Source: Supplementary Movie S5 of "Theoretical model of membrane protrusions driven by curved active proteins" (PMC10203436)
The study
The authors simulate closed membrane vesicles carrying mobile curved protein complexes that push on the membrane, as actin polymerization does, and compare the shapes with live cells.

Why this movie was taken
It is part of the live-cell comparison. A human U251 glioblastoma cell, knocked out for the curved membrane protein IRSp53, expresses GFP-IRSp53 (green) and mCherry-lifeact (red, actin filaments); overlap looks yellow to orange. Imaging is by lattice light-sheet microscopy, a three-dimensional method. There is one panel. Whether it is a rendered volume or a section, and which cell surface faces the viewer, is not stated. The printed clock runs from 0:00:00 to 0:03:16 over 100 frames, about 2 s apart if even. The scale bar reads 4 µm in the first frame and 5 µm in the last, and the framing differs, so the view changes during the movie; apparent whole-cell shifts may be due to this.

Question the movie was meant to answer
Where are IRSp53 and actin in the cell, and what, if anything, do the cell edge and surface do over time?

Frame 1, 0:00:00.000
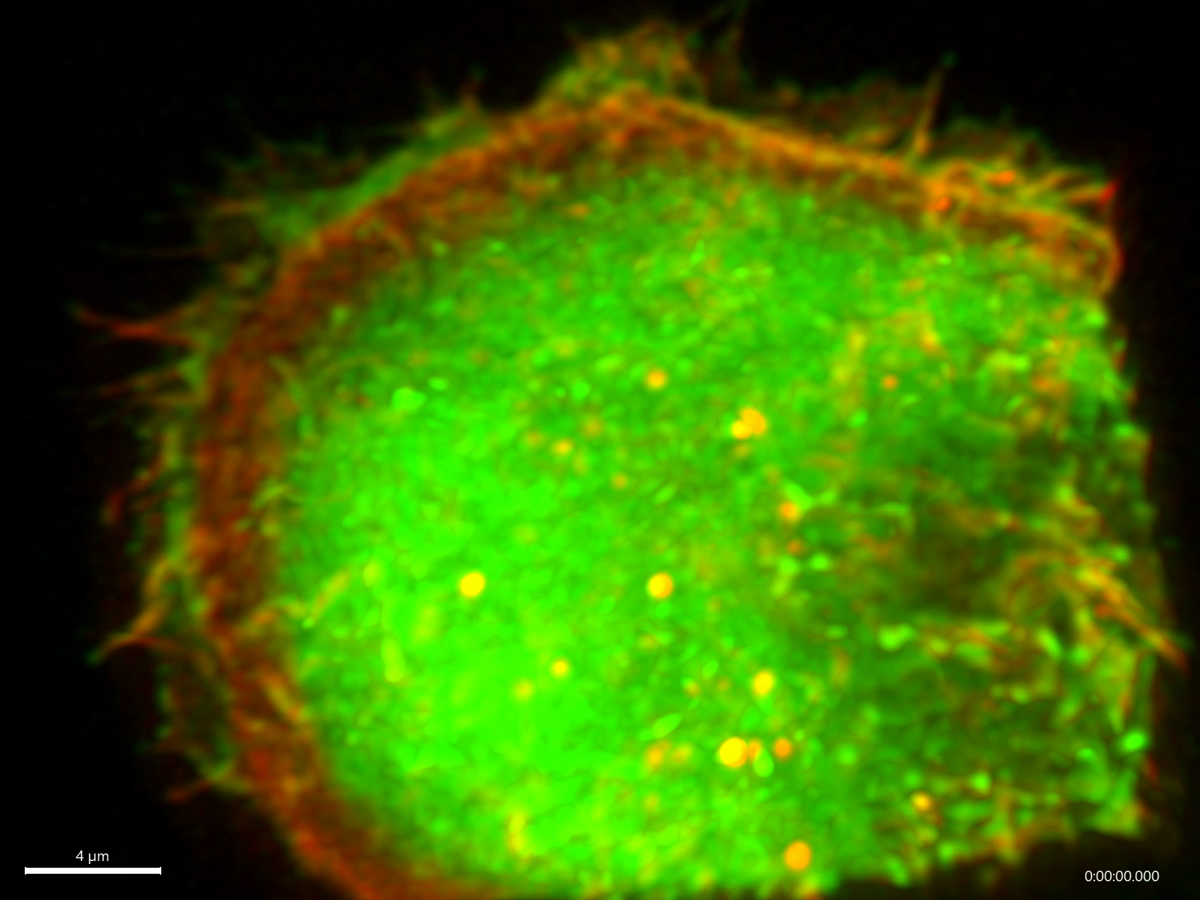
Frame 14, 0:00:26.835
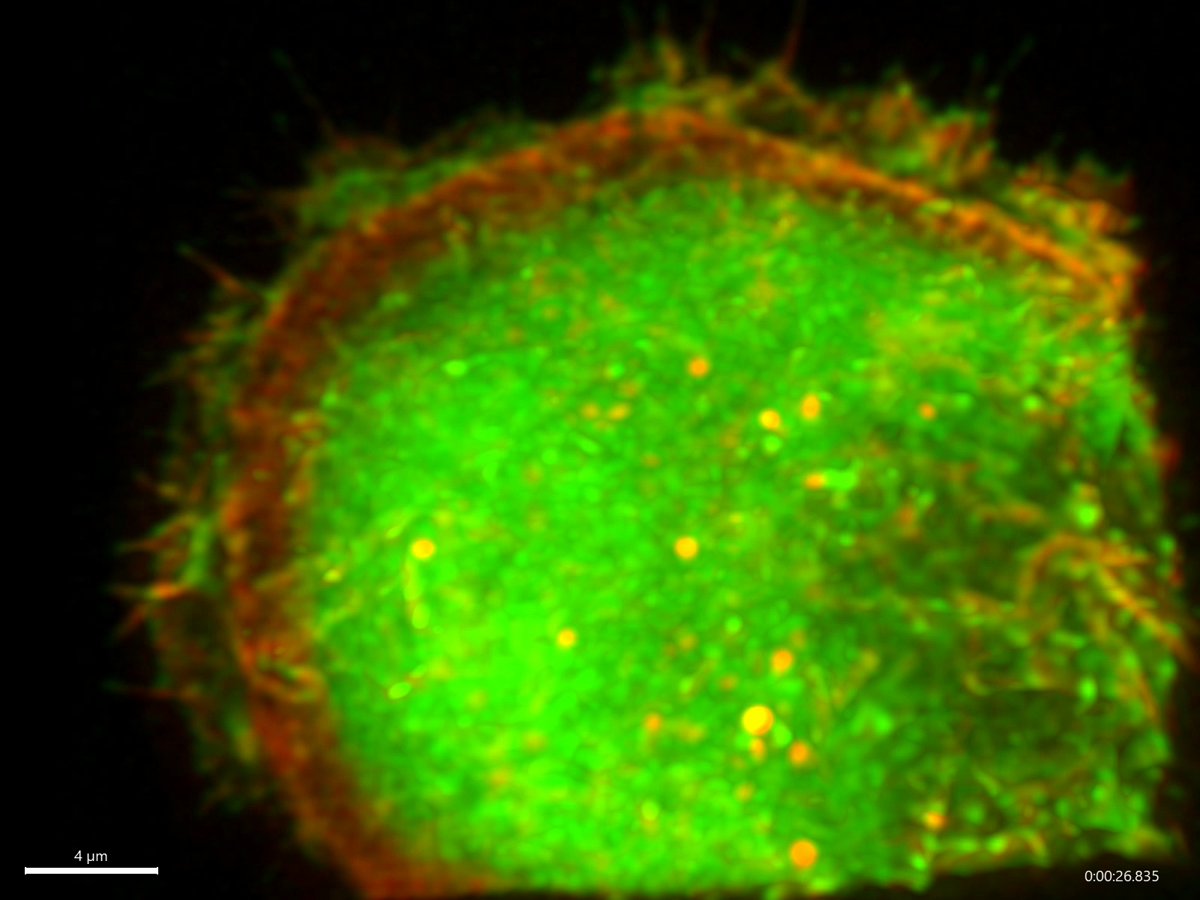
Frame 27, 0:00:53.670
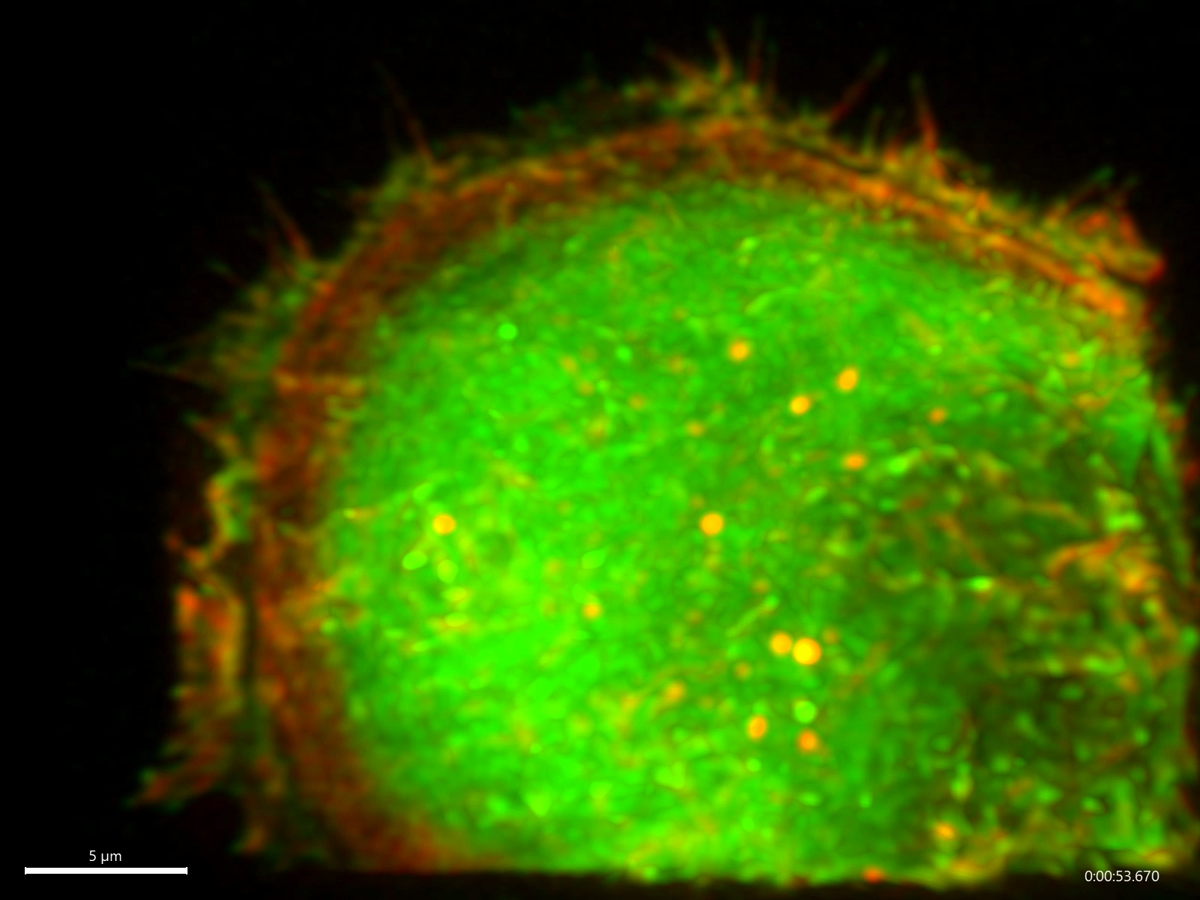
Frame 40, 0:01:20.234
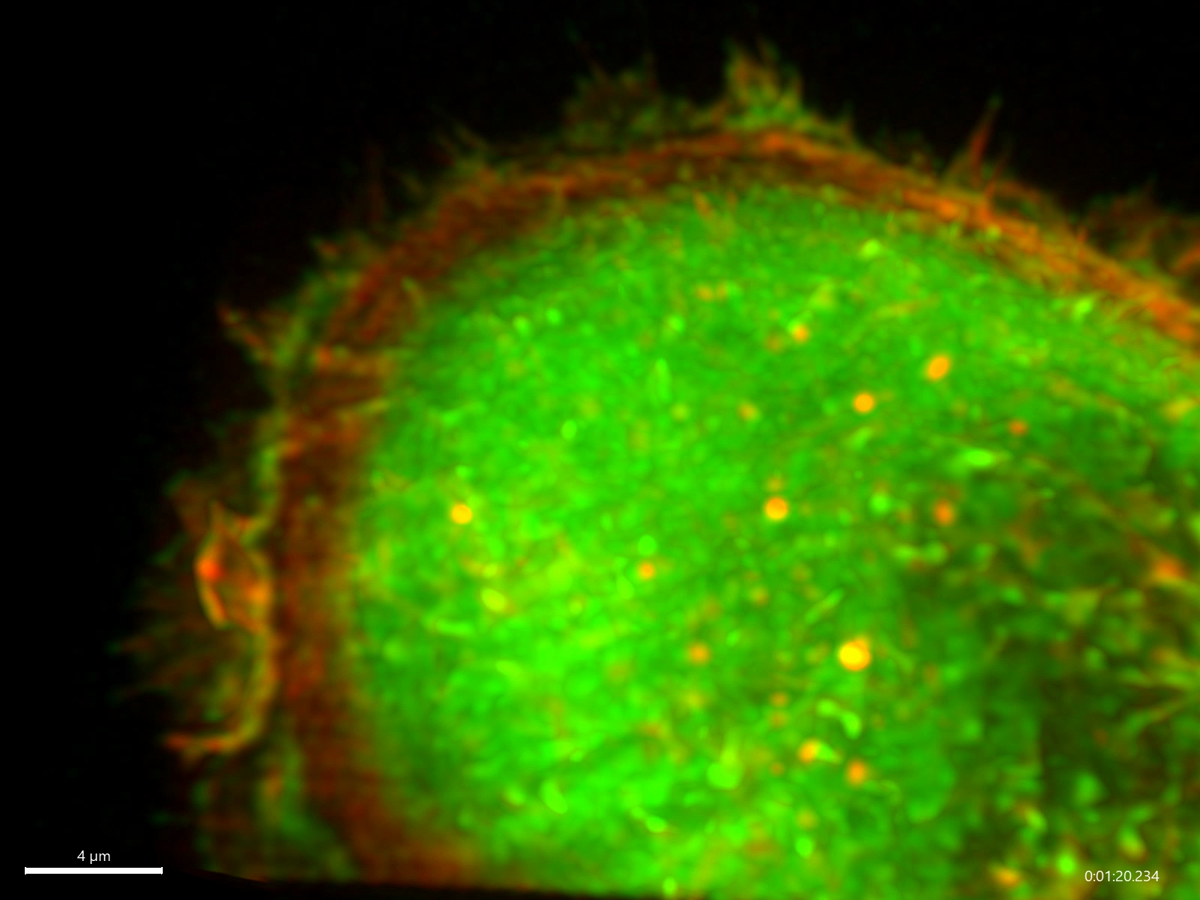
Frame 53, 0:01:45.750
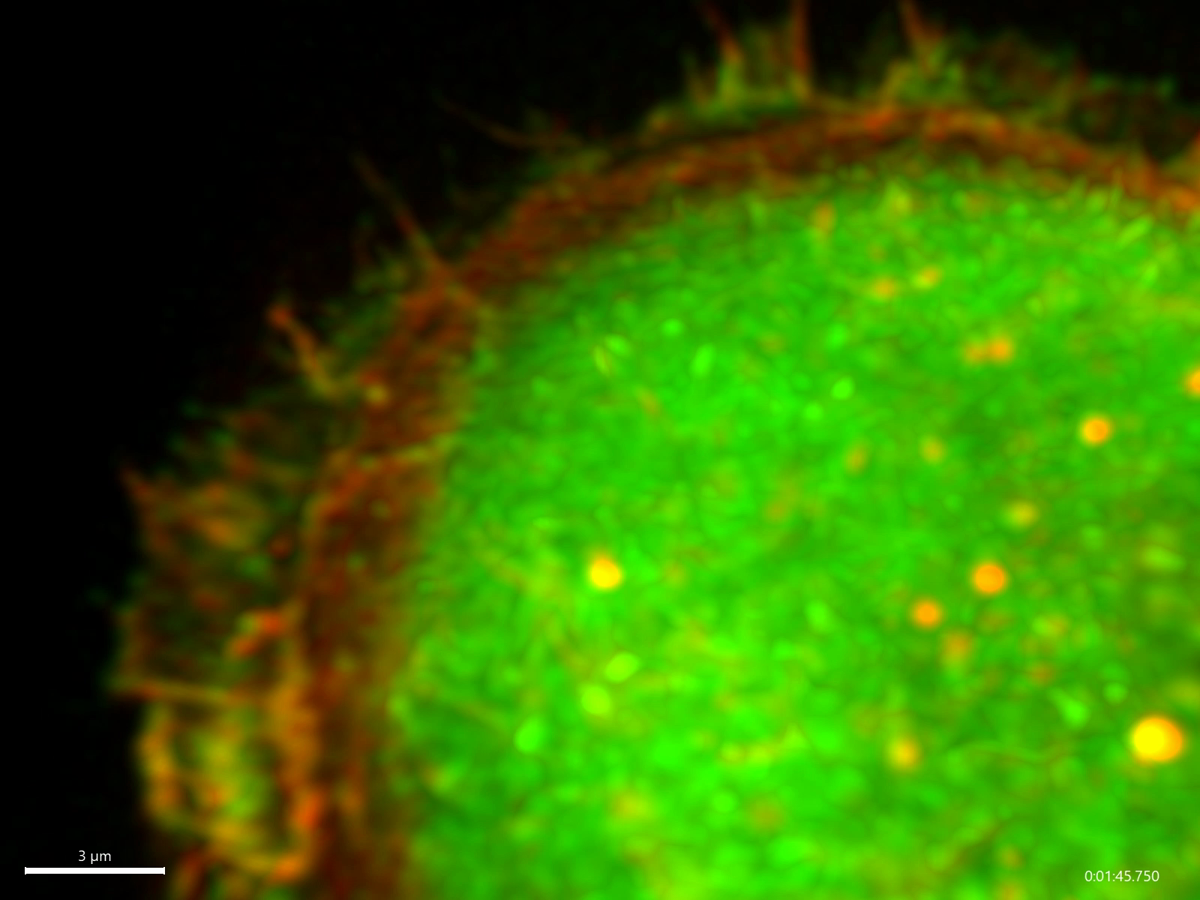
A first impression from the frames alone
Sheet margin lined by IRSp53 before lifeact fills it, then rim becomes actin-dominated. Seen: from the start to about frame 17 the sheet has a dim interior and a patchy IRSp53-lined margin. Lifeact fills it over about frames 17-26. The outer margin is then mostly actin, with stronger IRSp53 on the band-facing side. Inference: IRSp53 may mark the edge before actin assembly and then be outgrown or displaced inward. This is the nearest the movie comes to a temporal order for curvature-actin feedback. A fixed IRSp53 coat on the rim would not predict the later reversal. Caveats: sparse actin may be below detection, and the slowly turning sheet may show a different face.

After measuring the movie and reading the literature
Cell-edge sheet brightens as its protein rim fades
In one human glioblastoma cell, a thin edge sheet loses an outer rim rich in the membrane-bending protein IRSp53 as both IRSp53 and actin brighten in it, but actin is there from the first frame and IRSp53 does not measurably arrive before it.

Not testable here: the height or thickness of this sheet, because the movie is a turning rendering with no membrane label. Everything below comes from one cell.

The sheet the first reader chose is real. For about nineteen frames it is a thin flap outside the actin band whose outermost edge is richer in IRSp53. A steady two-to-three-pixel colour offset exaggerates this. After correction a lead of roughly 0.1 um is left, and it reaches zero by frame 23. A second sheet starts with a similar lead and loses it (2 of 2). Elsewhere on the rim little or no lead remains after the same correction, so it is local and sub-resolution.

The rest of the description does not hold. Lifeact is already the stronger displayed signal inside the sheet at frame 1. When the sheet brightens both colours rise, while the neighbouring band stays steady. The band-facing stripe is bright in both, so it is not IRSp53 pushed inward. At the rim IRSp53 hardly changes while actin rises.

The best account is a lamellipodium turning into a ruffle. Seen: two bright two-coloured lines, then a ridge, then a new faint sheet outside it. Inferred: that the first sheet thickened, lifted or folded. Video6 shows two lifted structures poorer in IRSp53 than the flat sheet (2 of 2), and Fig 9E shows one, but neither is this sheet. Against a simple retraction story, the first sheet widened up to frame 23, and the second lost its lead while moving outward.

Video6, a fixed section, tests order. In a 24-pixel rim IRSp53 and actin rise and fall together: at most 1 of 17 edge blocks has IRSp53 first, and an imposed lag was recovered. In the outermost 12 pixels lags scatter with the way the edge is defined, so order at the very tip is undecided. IRSp53-before-actin is thus unsupported rather than excluded at that scale.

One weaker relation appears. The IRSp53 share of the rim is higher during advance in 16-17 of 17 blocks, in both halves of the movie and after removing total brightness. Neighbouring blocks are not independent, and it is chiefly actin that varies. Cause is untested.

The paper describes IRSp53 at protrusion tips, detachment and retraction, with no such timing. The nearest opened paper found I-BAR and actin mostly simultaneous in filopodia; WAVE enrichment is known to follow edge velocity. This is most likely ordinary lamellipodium-to-ruffle behaviour.

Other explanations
1. IRSp53 first, actin second, IRSp53 then displaced inward (first reader): about 8%. Against: lifeact present at frame 1, joint rise, no green-first lag for the 24-px rim in Video6. For: rim lead fades in 2 of 2 sheets, deep R/G rises transiently to frame 22; the outermost-rim lag test is inconclusive, and sub-frame order is unseen.
2. View change plus misregistration only: about 17%. For: turning view, 2-3 px offset, opposite sign at the right side (mostly the cropped border). Against: offset in the band is constant while the lead falls.
3. Real actin accumulation in a sheet that stays flat, IRSp53 kept at the rim but outshone: about 15%. For: rim green changes little (37->33) while rim red rises 31->51. Against: interior green also doubles. Cannot be separated from the best explanation without a membrane marker.

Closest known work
Nearest: PMC2682576 (opened): GFP-I-BAR with mCherry-actin in filopodia; dynamics usually indistinguishable, actin lags only rarely. Same: two-colour timing, mostly simultaneous. Differs: isolated I-BAR, filopodia, B16F1. It cites Nakagawa 2003 (not opened) for IRSp53 at tips of protruding lamellipodia.
PMC8185649 (opened): WAVE complex recruits IRSp53 to saddle curvature; WAVE enrichment correlates with edge velocity (rho 0.613, one displayed cell). Differs: WAVE, not IRSp53/actin ratio.
PMC6385187 (opened): IRSp53 lies outside F-actin at filopodium sides; static super-resolution.
PMC3080874 (opened): IRSp53 in circular dorsal ruffles, fixed stain, with a curvature-actin model.
PMC8355319 (abstract only): lattice light-sheet of ruffles forming macropinosomes.
Left as new: at most the IRSp53:lifeact ratio of a free sheet rim against edge motion, in one cell.

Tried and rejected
Vesicle registration: scatter of several px, unusable; replaced by band cross-correlation, while the body gave r of only 0.09-0.16, uninformative. Right edge as mirror control: green lead negative (-0.03 to -0.40 um), as misregistration predicts, but largely the cropped border. Other edges: upper-left lead 0.02-0.12 and top 0.03-0.09 um before correction, so little or no lead remains there once 2 px (0.06 um) is removed: the rim lead is not general around the cell. A check stopped on an error; its brightness part was redone in a check. Edge-to-body width: threshold fails after frame 26; up to frame 23 it suggests widening (3.8->5.2 um), not retraction, so retraction during frames 17-23 is not supported. Thin-rim lag in Video6 peaks at -7, 0 or 0 by edge definition. The 12-36 px zone gives ratio-velocity r of 0.21-0.25 at +4 to +5 frames, unlike the rim. Frame interval of Video6 unknown.

